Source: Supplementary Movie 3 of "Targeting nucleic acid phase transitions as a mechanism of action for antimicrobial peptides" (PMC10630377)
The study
The authors ask how antimicrobial peptides that can reach intracellular targets act on nucleic acids. They mix three peptides (P113, Os-C and Buforin-2) with RNA in vitro and examine the mixtures by microscopy and biophysical methods.

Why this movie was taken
It is part of the basic description of the material properties of peptide-RNA condensates; each peptide has its own movie, and this one is Buforin-2 with poly(A) RNA, a homopolymer without secondary structure. There are no cells. Green is the FITC-labelled peptide (in this study, labelled peptide is mixed 1:19 with unlabelled); RNA is not shown in a separate colour. The green bodies are the condensates. Single panel, apparently confocal fluorescence. The printed clock runs from 0 to 2720 s, about 10 s per distinct frame (many frames are duplicates). Scale bar 10 µm. The exact concentrations and focal height for this movie are not stated; the paper's standard buffer has 150 mM KCl, 1 mM MgCl2 and 5% PEG, pH 7.3.

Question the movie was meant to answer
How do Buforin-2-poly(A) RNA condensates behave over time, on their own and when near one another, and what does this suggest about their material state?

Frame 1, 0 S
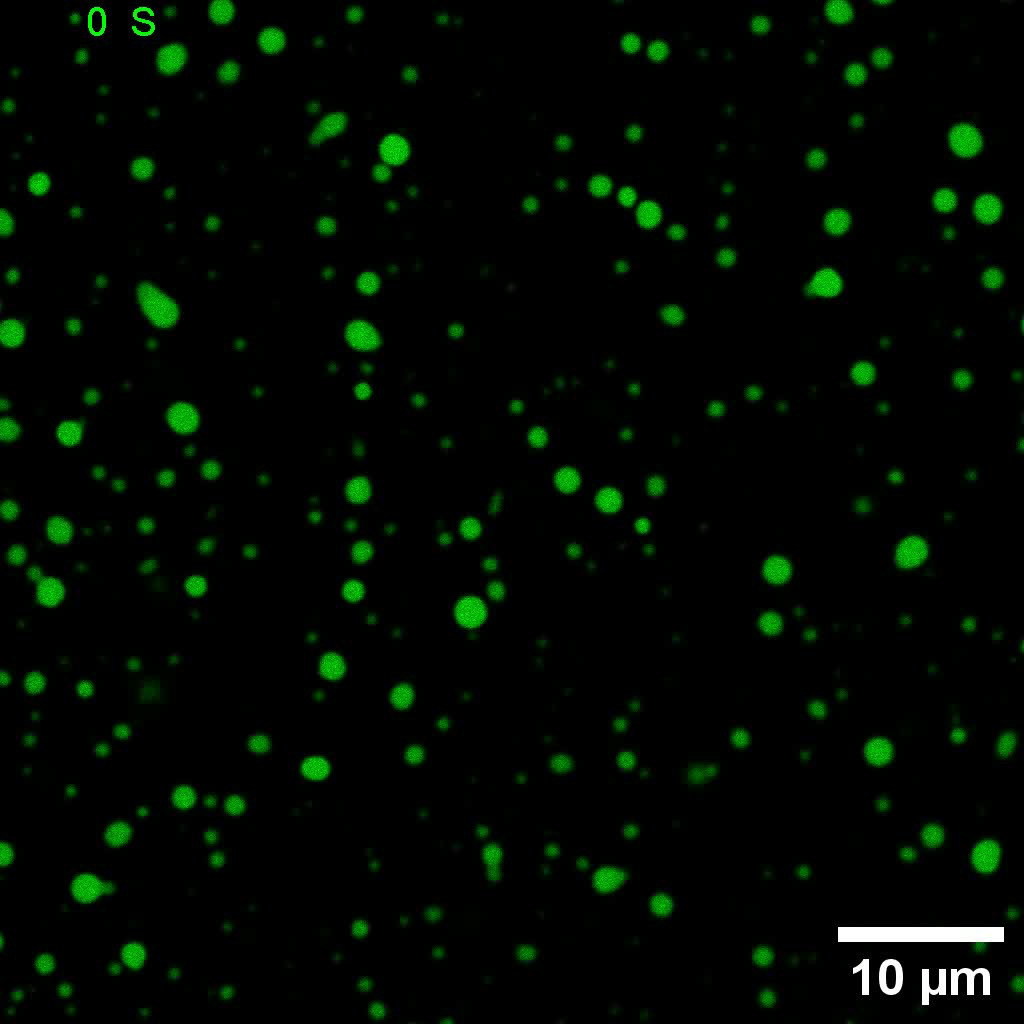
Buforin-2, a short arginine-rich peptide derived from histone H2A, has condensed with poly(A) RNA into a dense phase of micrometre-sized droplets. The peptide carries a net charge of about +6 (PMC10568295) and each RNA chain one negative charge per nucleotide. Many weak, multivalent contacts can therefore crosslink them, releasing counterions, while PEG crowding favours demixing. Poly(A) should not base-pair with itself near neutral pH, but its adenines stack strongly into single-stranded helices (PMC11839098), so stacking contacts could still add to the network and slow it. The movie tests whether that network rearranges: liquid droplets that touch should merge and round up at a rate set by surface tension against viscosity, whereas gels or solids should stick and keep their shape.

Phase separation is already well advanced at clock zero. The labelled peptide is concentrated in round bodies up to about 2 µm across, with a nearly dark solution between them. Fairly even signal inside the larger bodies gives no hint of internal compartments. Most are round, as surface tension would produce, but a few are pear-shaped (the longest about 3 µm), tailed or paired. These are probably fusions caught partway, which would imply slow relaxation, though arrested aggregates or surface pinning would look the same in one frame. The dimmer small bodies may simply lie partly outside the optical section.

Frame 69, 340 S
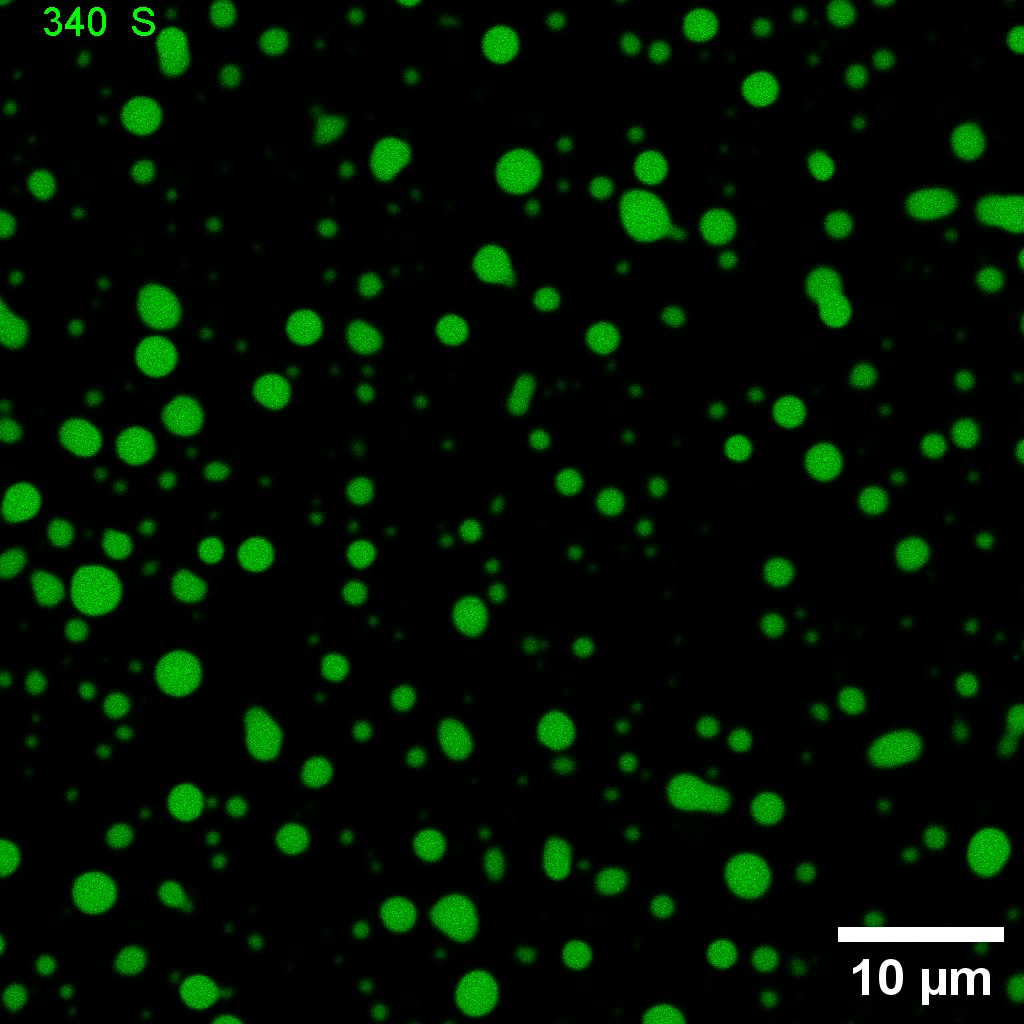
Condensates are raining onto the imaged plane and coalescing where they land, which is how liquid behaves, though a viscous one. Most new bodies appear already full-sized, some first as a blur that then sharpens nearby, so settling from the solution above probably supplies them rather than growth in place. The largest are now about 3 µm across. Many isolated droplets barely move or change size, suggesting that they rest on the glass and that peptide exchange through the dilute phase adds little to coarsening.

Contact does lead to merging: two neighbours near the left side touch, form a neck and become one pear-shaped body within about two minutes, and a tailed droplet seen at zero has rounded up. This supports the earlier fusion reading for at least some irregular shapes. Relaxation is slow, however: one merged body on the right stays elongated for nearly three minutes. High viscosity could explain this, but adhesion to the glass may also hold edges in place.

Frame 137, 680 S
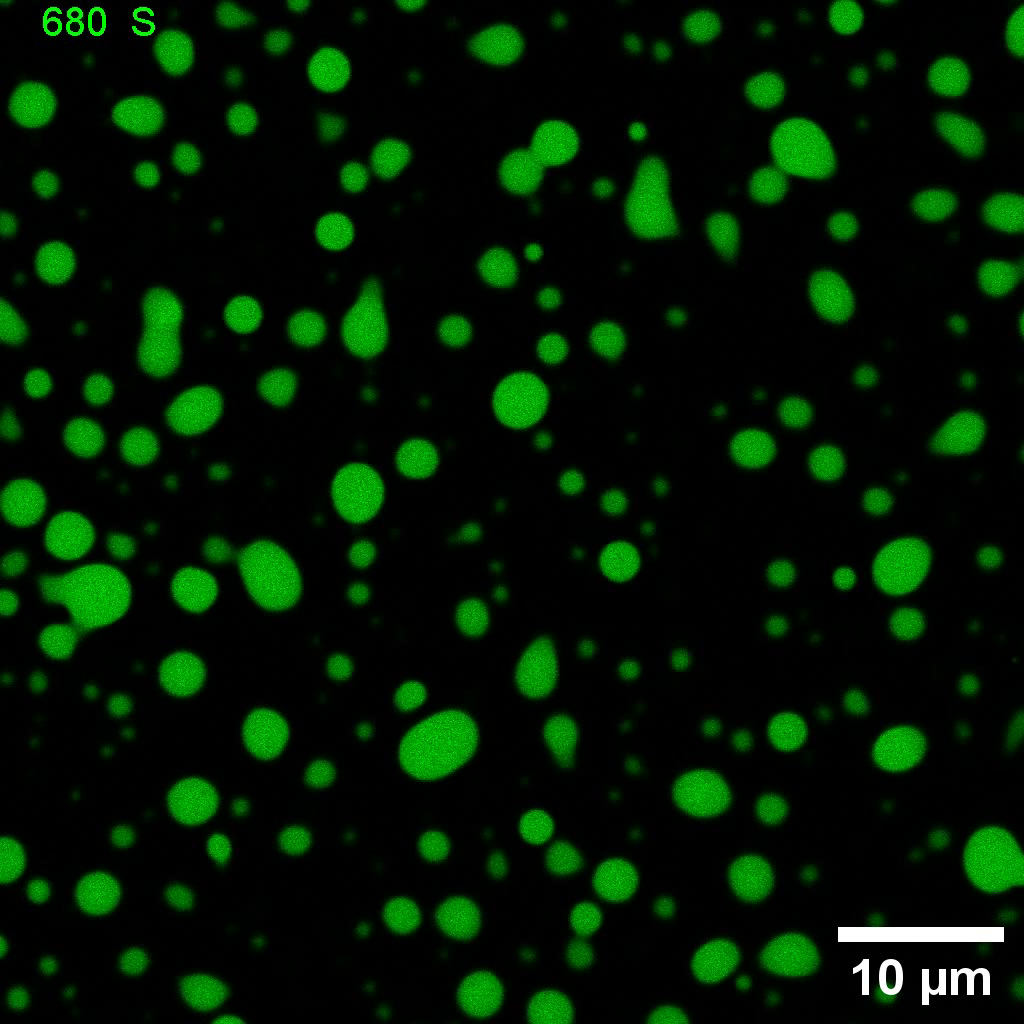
Coalescence now dominates, and it points to a liquid whose rounding is partly held back by adhesion to the surface. Where a newly settled condensate lands against a resident one, a neck forms and largely fills within about a minute or two, leaving a smooth oval. One of the largest bodies, about 5 µm long, arose this way below the field's centre: between 530 and 670 s its width grows from 3.0 to 3.6 µm while its length falls only from 5.4 to 5.1 µm. Surface tension can therefore still rearrange the peptide-RNA network, although the outer ends hardly draw in.

Merging between two residents is more telling. A pair at left joined by about 510 s but remains a waisted dumbbell at 680 s, just as a newcomer lands on its upper half, its ends almost where the separate droplets had been. Elsewhere, tails and arms mark the former sites of absorbed smaller neighbours. Viscosity alone should slow retraction everywhere, so these fixed ends favour pinning at the glass, as suspected earlier. Ageing into a gel could add resistance, but fresh contacts still fuse, arguing against general hardening so far.

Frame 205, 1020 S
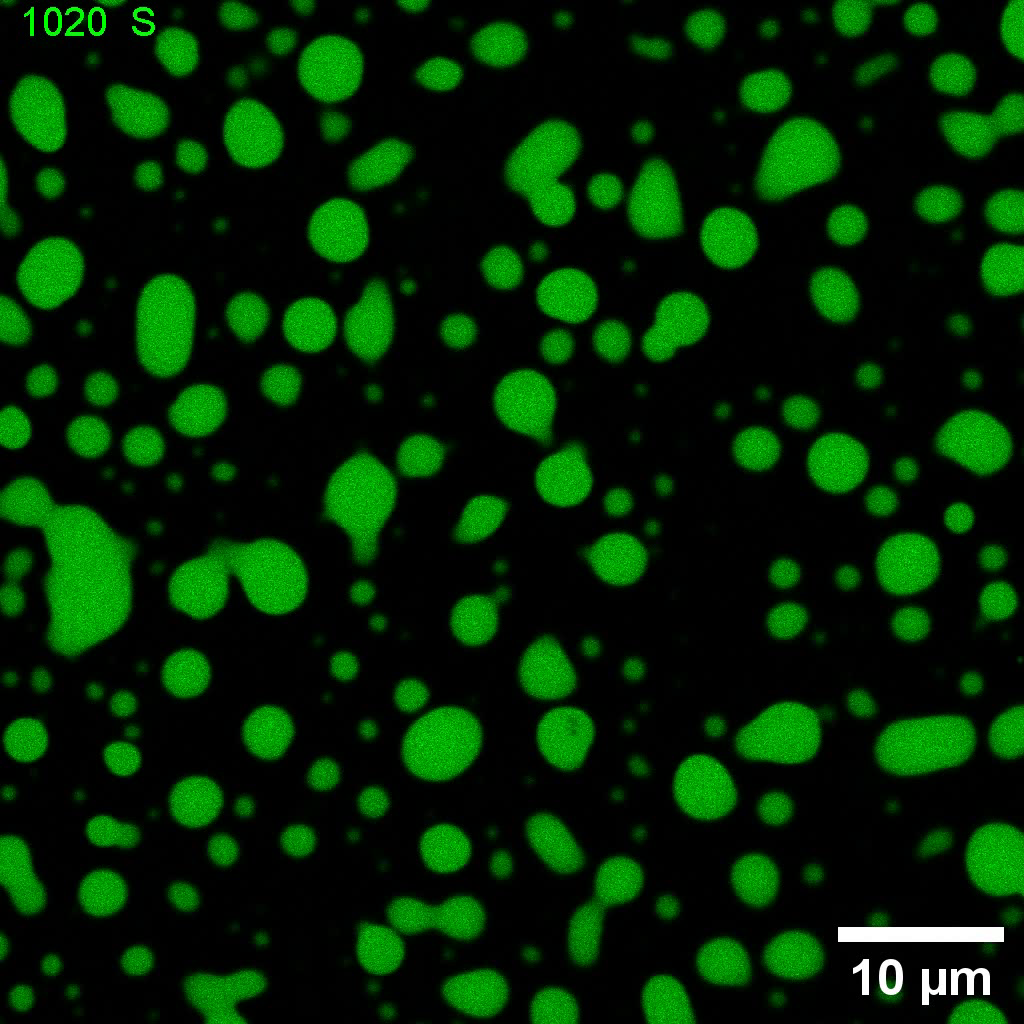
The peptide-RNA fluid still flows together, but its outer edges stay put, which strengthens the case for a liquid pinned to the glass. At right, a newcomer fuses with a resident from about 780 s, and between 820 and 1020 s the resulting capsule widens from 3.0 to 3.4 µm while its length falls only from 6.3 to 6.1 µm. The waisted dumbbell also becomes a smooth capsule, but with added material: besides the newcomer seen at 680 s, another lands at its upper end by 840 s and lengthens it from 5.3 to 6.3 µm. Small residents also act as bridges: one left of centre now links two larger condensates through an arched neck, and tails point to other absorbed neighbours. At left, repeated merging built an irregular mass about 11 µm long.

Droplets landing from above also feed residents directly: at about 840 s one in the upper right widens abruptly from 2.2 to 2.8 µm without swallowing a lateral neighbour. Small unmerged residents brighten together until about 950 s and then fade, so their apparent size follows the imaged plane and cannot test ripening here.

One condensate below centre now holds small dim spots, perhaps dilute solution trapped during a merger. Since necks still fill within minutes, general hardening remains unsupported.

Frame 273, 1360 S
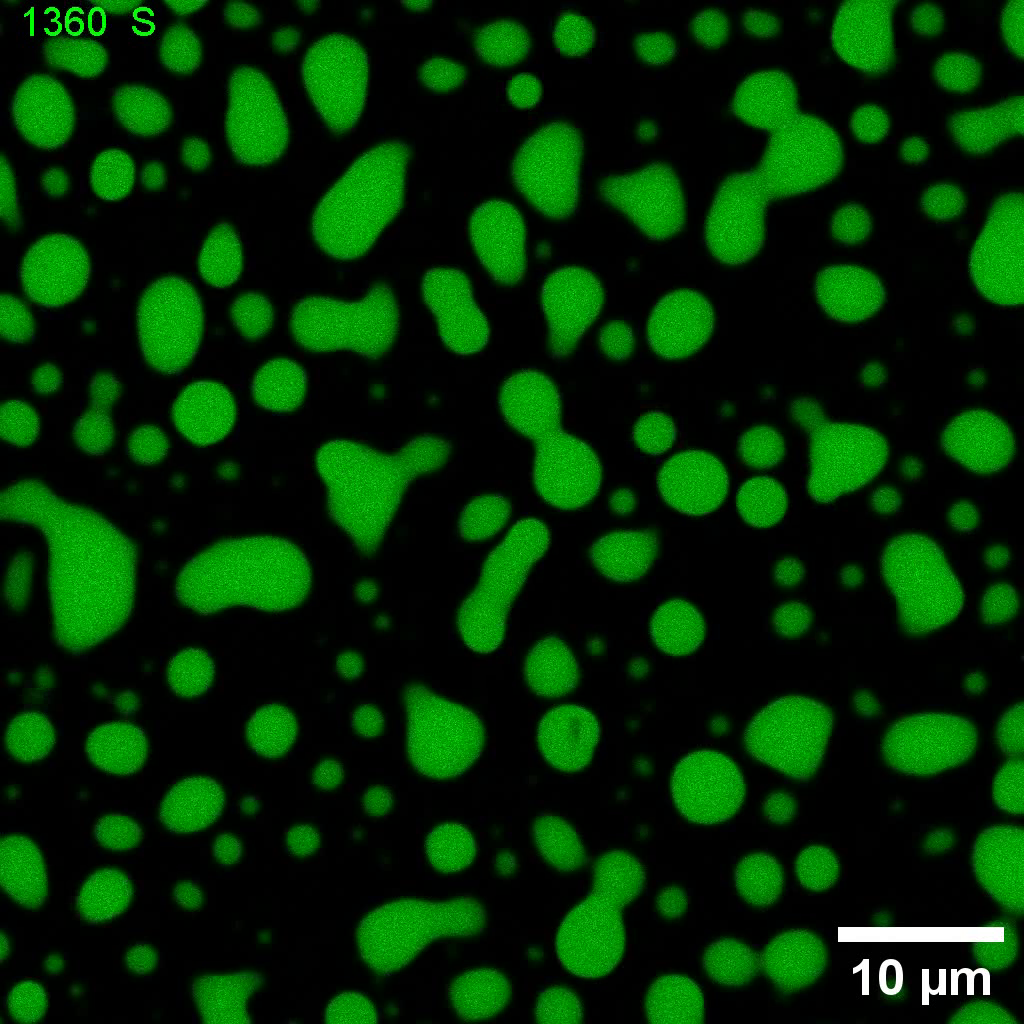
The peptide-RNA liquid now assembles mostly into strings and branched bodies, because fluid fills necks faster than ends withdraw. A newcomer landed close beside a resident below centre by about 1150 s, touched it near 1200 s, and another joined its tip near 1305 s; by 1360 s all three formed a smooth rod about 9 µm long. Newcomers also helped build the three-lobed chain at upper right. By contrast, two central residents with facing tails joined through a thin neck that is still thickening after nearly three minutes, as expected if adhering bodies cannot slide together.

The arched pair filled into a bean of almost unchanged length. The two earlier capsules, however, became slightly shorter and wider (from 6.2 to 5.8 µm and from 6.1 to 5.6 µm long), so pinning probably slows retraction rather than stopping it; high viscosity may contribute.

The dim spots in the condensate below centre have given way to one larger elongated spot, perhaps because trapped dilute pockets merged, which would need a fluid interior. Fresh necks still fill within about a minute, so hardening is not evident.

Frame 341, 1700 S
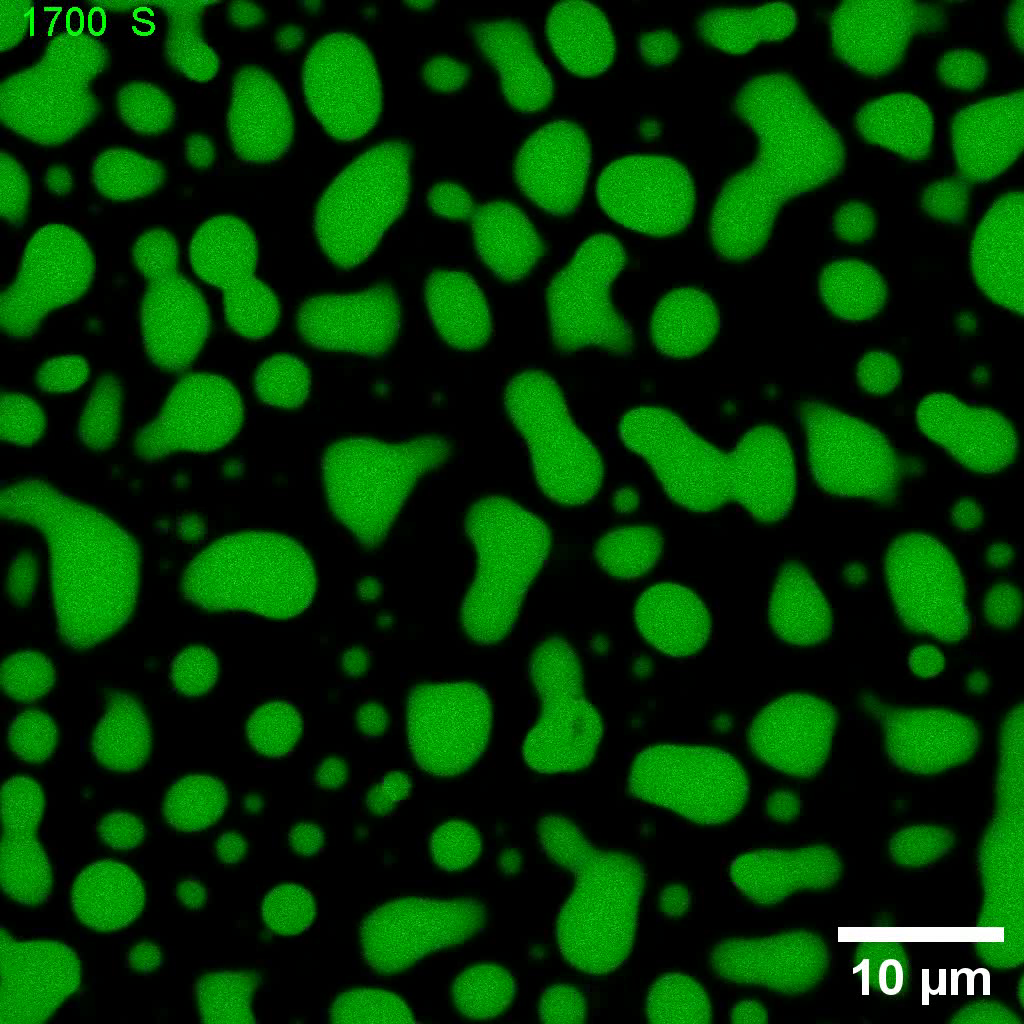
Each merger is now setting up the next, as the peptide-RNA liquid partly relaxes on a crowding surface. Right of centre, four round condensates pair off: one pair touches by 1415 s and the other by 1475 s, and each fills its neck into a capsule-like body. The pairs are still separate at 1585 s. As the one farther right shortens and widens, its flank meets the other pair, and by 1700 s a thick neck joins all four into a chain about 11 µm long. Round shapes and fresh fusion this late argue against general hardening.

Pinning explains the triangular body left of centre particularly well: its bulbous arm drains into the body while the tip hardly moves, so the interior flows although the edge is held. The central pair likewise fills its waist at almost unchanged length.

The condensate with the dim inclusion fuses with its upper neighbour and takes in a newcomer at its lower flank; the inclusion persists at about the same size, undisturbed by either merger. Isolated submicrometre droplets also persist, so ripening still looks minor.

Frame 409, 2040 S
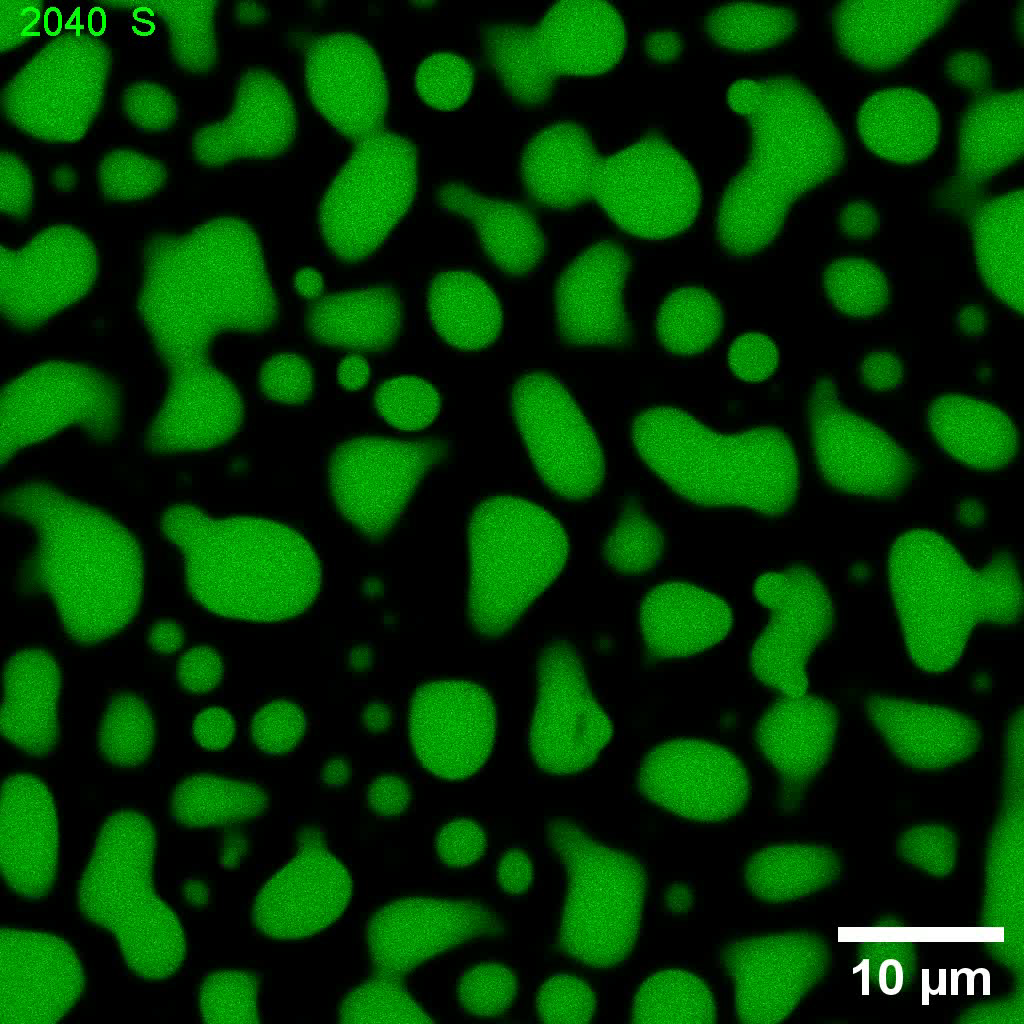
Coalescence is joining already merged peptide-RNA bodies into larger ones, and the condensates still behave as a liquid with anchored edges. Left of centre, a dumbbell necks with the tailed condensate below it from about 1740 s, and a second dumbbell joins its side from about 1805–1830 s, giving one mass about 14 µm long. At lower left, two round droplets touch by about 1785 s, fill into a capsule by 1900 s, and a third then joins the lower end by 1960 s. The four-part chain loses most of its waist and shortens only slightly, while the triangular body's arm tip stays fixed until about 1980 s.

Proximity alone does not produce fusion. A droplet settles by about 1740 s beside the large bean-shaped condensate left of centre, keeps a narrow gap for more than two minutes, then joins by 1925 s. The bean probably widened into it, with no clear sign of long-range attraction.

New contacts still form necks within a minute or so, so general hardening remains unsupported. Small residents dim together in two steps between about 1985 and 2030 s, and outlines shrink with them, which points to a shift of the imaged plane rather than ripening or retraction.

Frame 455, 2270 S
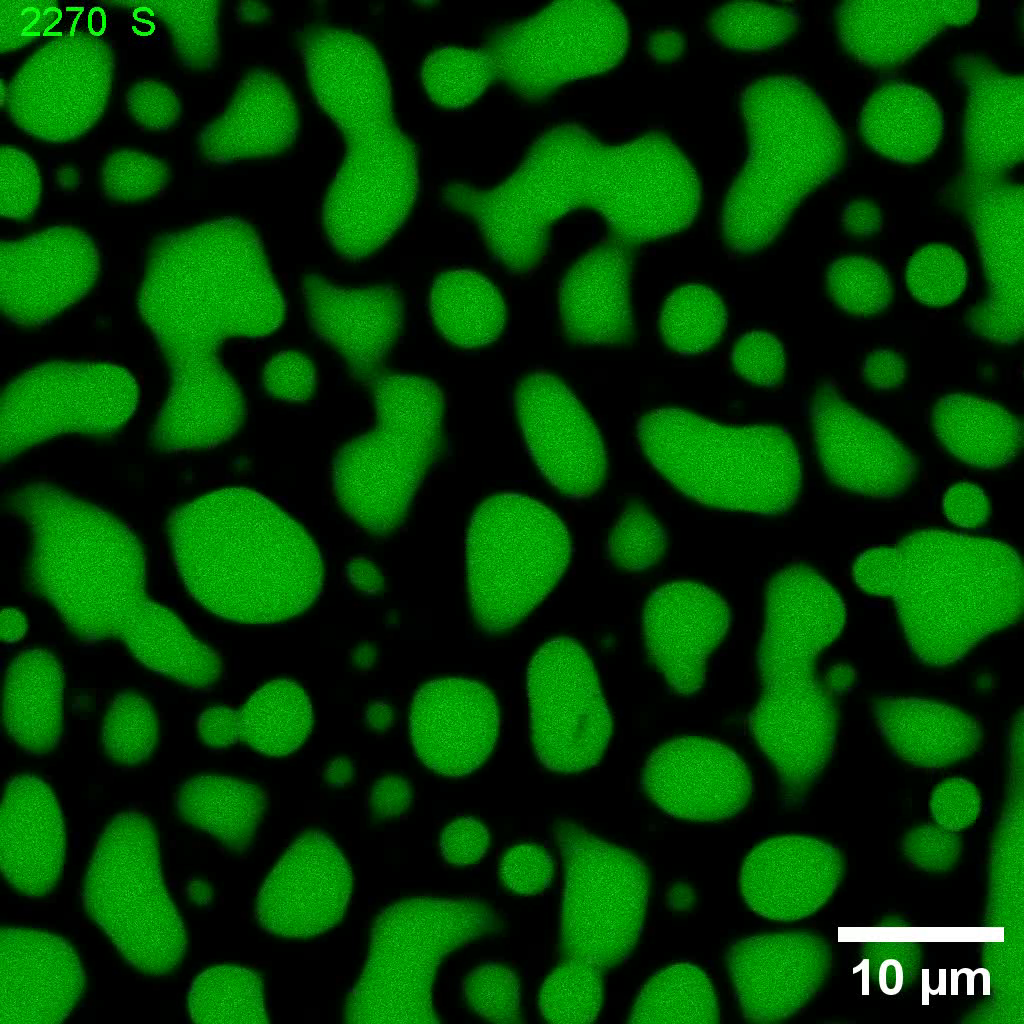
Newly settled peptide-RNA droplets now drive much of the coarsening, acting as bridges or swelling residents until they touch. In the upper centre, a droplet lands by 2115 s between the tailed condensate and the adjoining pair, and by 2195 s they form one arch. At left, another newcomer joins small residents, then fuses with the large body beside them.

Relaxation runs at two speeds. Bumps from fresh landings usually vanish within 40–80 s, including those on the large oval left of centre, which becomes a smooth body about 10 µm long and 7 µm wide. By contrast, the two-lobed body above it thickens its waist while its length hardly changes. Newcomers probably relax faster because they are small and initially not anchored to the glass; size and pinning both slow whole bodies.

Below the bean-shaped chain, a droplet waits beside a resident from 2115 s, then necks and blends by 2230–2270 s, again showing that fusion needs contact. The inclusion persists, and hardening remains unsupported.

